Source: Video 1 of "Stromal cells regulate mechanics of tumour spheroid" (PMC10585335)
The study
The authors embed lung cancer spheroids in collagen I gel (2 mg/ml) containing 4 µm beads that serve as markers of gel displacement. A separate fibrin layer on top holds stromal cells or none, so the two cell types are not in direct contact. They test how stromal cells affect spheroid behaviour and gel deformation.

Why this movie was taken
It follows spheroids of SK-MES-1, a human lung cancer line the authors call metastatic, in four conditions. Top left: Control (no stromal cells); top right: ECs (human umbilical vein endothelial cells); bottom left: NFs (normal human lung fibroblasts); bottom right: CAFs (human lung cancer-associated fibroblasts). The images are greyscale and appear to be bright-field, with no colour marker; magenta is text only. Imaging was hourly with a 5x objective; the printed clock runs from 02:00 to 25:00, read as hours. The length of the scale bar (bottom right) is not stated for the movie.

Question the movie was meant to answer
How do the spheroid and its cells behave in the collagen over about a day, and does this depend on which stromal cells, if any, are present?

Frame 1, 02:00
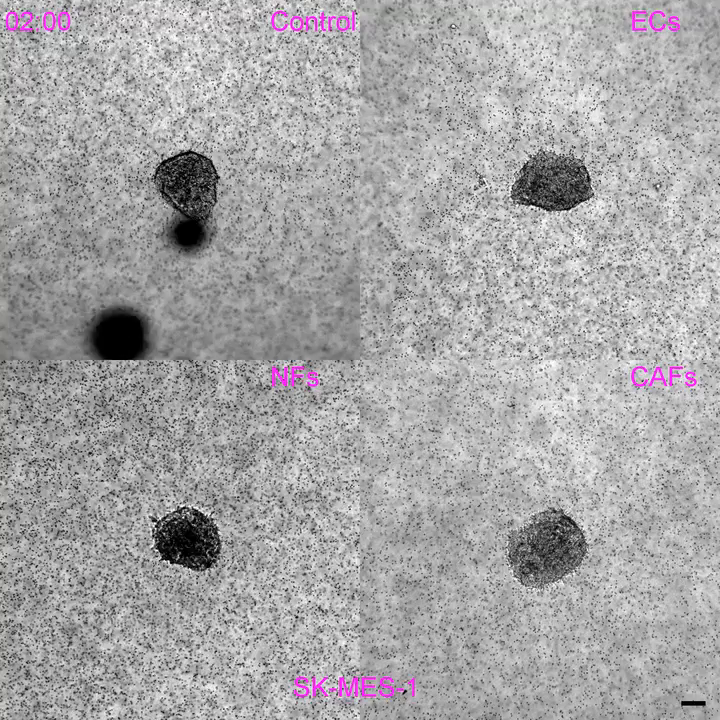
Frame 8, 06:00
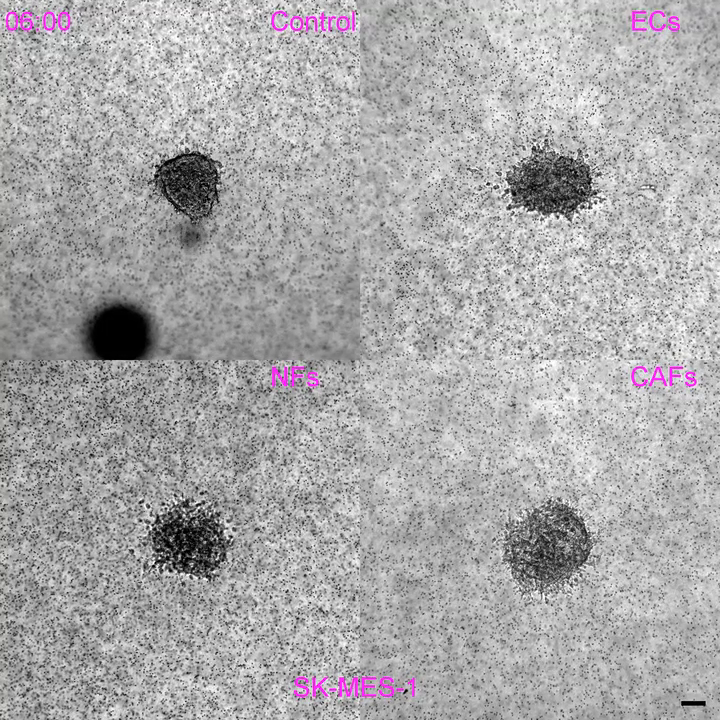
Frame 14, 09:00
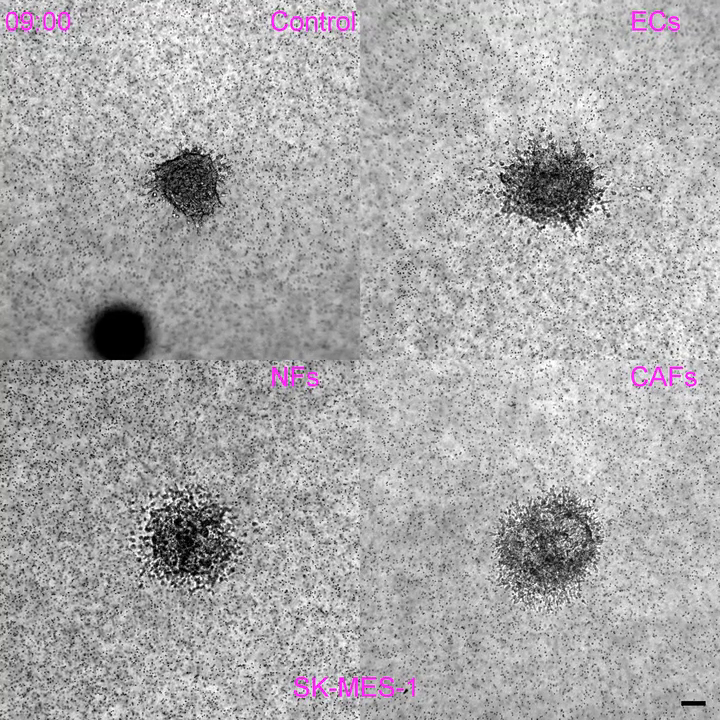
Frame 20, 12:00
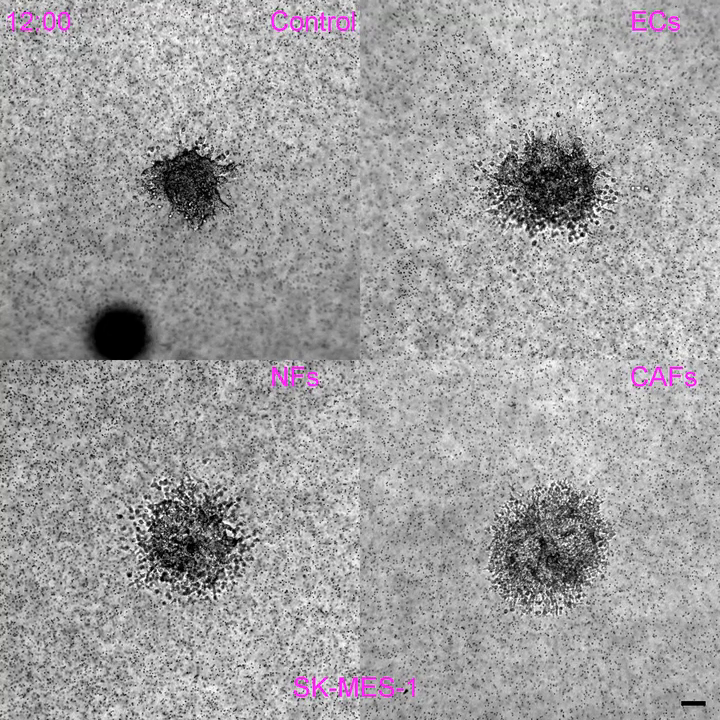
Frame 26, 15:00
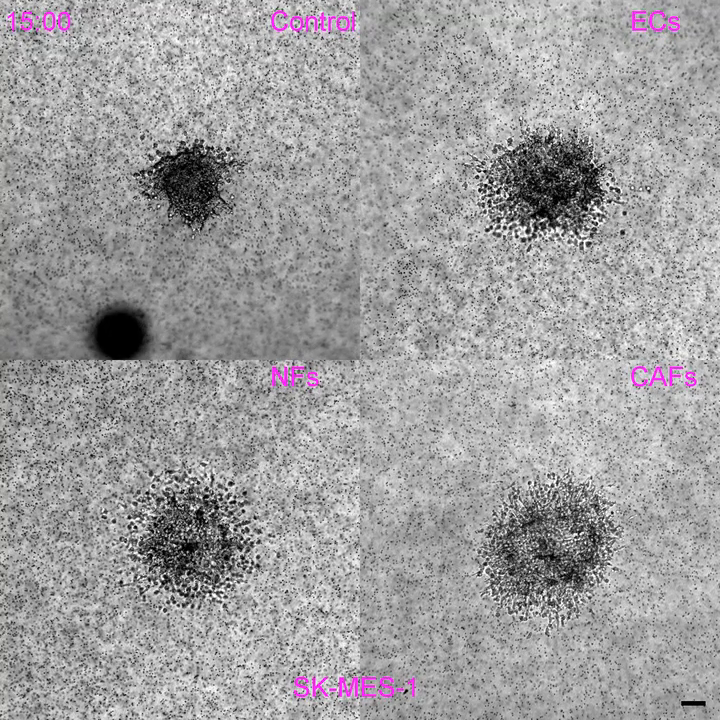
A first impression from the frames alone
Matrix pulling is decoupled from dispersal: NF and CAF spheroids spread far while barely deforming the gel. The frames show beads drawn in by about one and a half cell widths near the EC spheroid and just over one near the control, but only about a fifth near the NF and CAF spheroids, although these spread at least as far as the EC spheroid and further than the control. If invasion ran mainly on collective traction, larger spread should bring larger displacement. Possible explanations (inference): fibroblast-derived signals switch cells to a low-traction or protease-led mode; separated cells pull in uncoordinated directions that cancel; or the NF and CAF spheroids lie near a rigid base that pins the beads.

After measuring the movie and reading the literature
Tumour cells spread far without pulling the gel
In this movie the two lung cancer clusters grown under fibroblasts spread about as far as the one under blood-vessel cells, yet left the surrounding gel almost where it began while the other had drawn it in; the authors already plot and discuss this.

What cannot be tested here comes first: the movie has one spheroid per condition, no inhibitors, no recorded height and no force measurement. It can show how far beads move and cells spread, not why.

Within that limit the first reader is right. In 2 of 2 fibroblast panels (one NF, one CAF) cells spread widely while the gel ends almost where it began. Inward bead displacement at 25 h was 6.0 px for control, 7.2 for EC, 0.2 for NF and 0.4 for CAF. Over 108 choices of centre, ring, start hour and fit, the two groups never overlapped, although NF and CAF could not be told from zero. Artificial pulls added to the frames were recovered in 4 of 4 panels, and focus was steady.

The fibroblast spheroids do pull at first, by 1.4 and 1.1 px at 11 h, and then lose nearly all of it as cells leave. At 10 h the EC, NF and CAF spheroids cover areas within 3% of each other, with outer displacements of 6.8, 1.1 and 0.8 px.

In the one other movie (A549), CAF pull is again low but NF pull is high and EC pull low. The pattern therefore belongs to SK-MES-1 in this data, not to tumour spheroids generally.

The paper already reports it. Fig. 3 plots low displacement and higher invasion for NFs (n = 9) and CAFs (n = 8) against control (n = 7), with the same rise and fall. The text proposes a shift from collective pulling to single-cell escape, perhaps with proteases. Its averages show a smaller early gap than this movie, so the movie is a strong example rather than a typical one.

The switch is the best account, at about 50%. Against it, the EC spheroid also scatters widely yet pulls most, and IL-6 raised invasion without significantly lowering displacement. A gel stiffened by the fibroblast layer remains possible, since stiffness was measured without cells. A rigid base is unlikely given the 870 um cushion.

What is left is small. The paper says pull and invasion are negatively correlated in all cases, but its own EC means for SK-MES-1 do not follow. 'Separable' fits better than 'inverse', on one EC spheroid here and non-significant comparisons there. As a new finding this scores low.

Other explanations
1) Protease-led path clearing or local loss of gel anchorage, alone or with the switch. For: authors speculate on MMPs and report preliminary MMP-2/-9 activity in all stromal cases, Supp. Fig. 13. Against: no inhibitor test; 'all stromal cases' includes EC, which pulls strongly. About 20%.
2) Gel stiffened or pre-stretched by the fibroblast layer, so equal force moves beads less. For: stiffness was measured on acellular gels only (Supp. Fig. 4 legend); NF panel drifts uniformly about 2.8 px. Against: separate fibrin layer chosen to limit contraction; A549 under NFs still pulls 5.4 px; does not by itself explain the decline. About 15%.
3) Rigid base nearby. Against: collagen cushion about 870 um thick beneath and replicates agree. Spheroid height in these panels is not recorded. About 3%.
4) Tracking, drift or defocus artefact. Against: injected pulls recovered, sharpness steady, 108 settings agree. About 1%.
5) Uncoordinated single-cell pulls that cancel: overlaps with the best explanation and cannot be separated from it here.
6) Out-of-plane pull or spheroid-to-spheroid variation. Out-of-plane cannot be tested in one plane. Variation alone is unlikely given paper replicates, but may exaggerate the size of the gap here. About 10% together.

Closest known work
PMC10585335 (opened; source, nearest): same finding, assay, replicates and explanation. Left as new: only that the EC exception is not discussed in the text read. PMC7192581 (opened, passages): spheroid contractility in collagen with beads; no stromal layer; nothing on low pull with high spread in the passages read. PMC4791242 (opened, passages): fibrosarcoma spheroids need large net contractile force before invasion; the opposite emphasis, though early pull then invasion is shared. Search listing only, not opened: PMC4896628 (tensile forces facilitate invasion), PMC11069407 (early far-field contraction by surface tension in glioblastoma spheroids).

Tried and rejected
Variance-based area segmentation failed. Texture decorrelation worked for SK-MES-1 but failed for A549 (areas as low as 0 px2), so no A549 spread is quoted. Defocus, drift, choice of centre, ring, start hour and fit were rejected as causes. Outward motion in the CAF panel at 60-100 px (-3.7, -0.5 px) and NF at 80-100 px (-0.5 px) lies at or under the invading front; I treat it as tracked cells, but a real outward push by the growing front is not excluded. Supplement images could not be viewed.

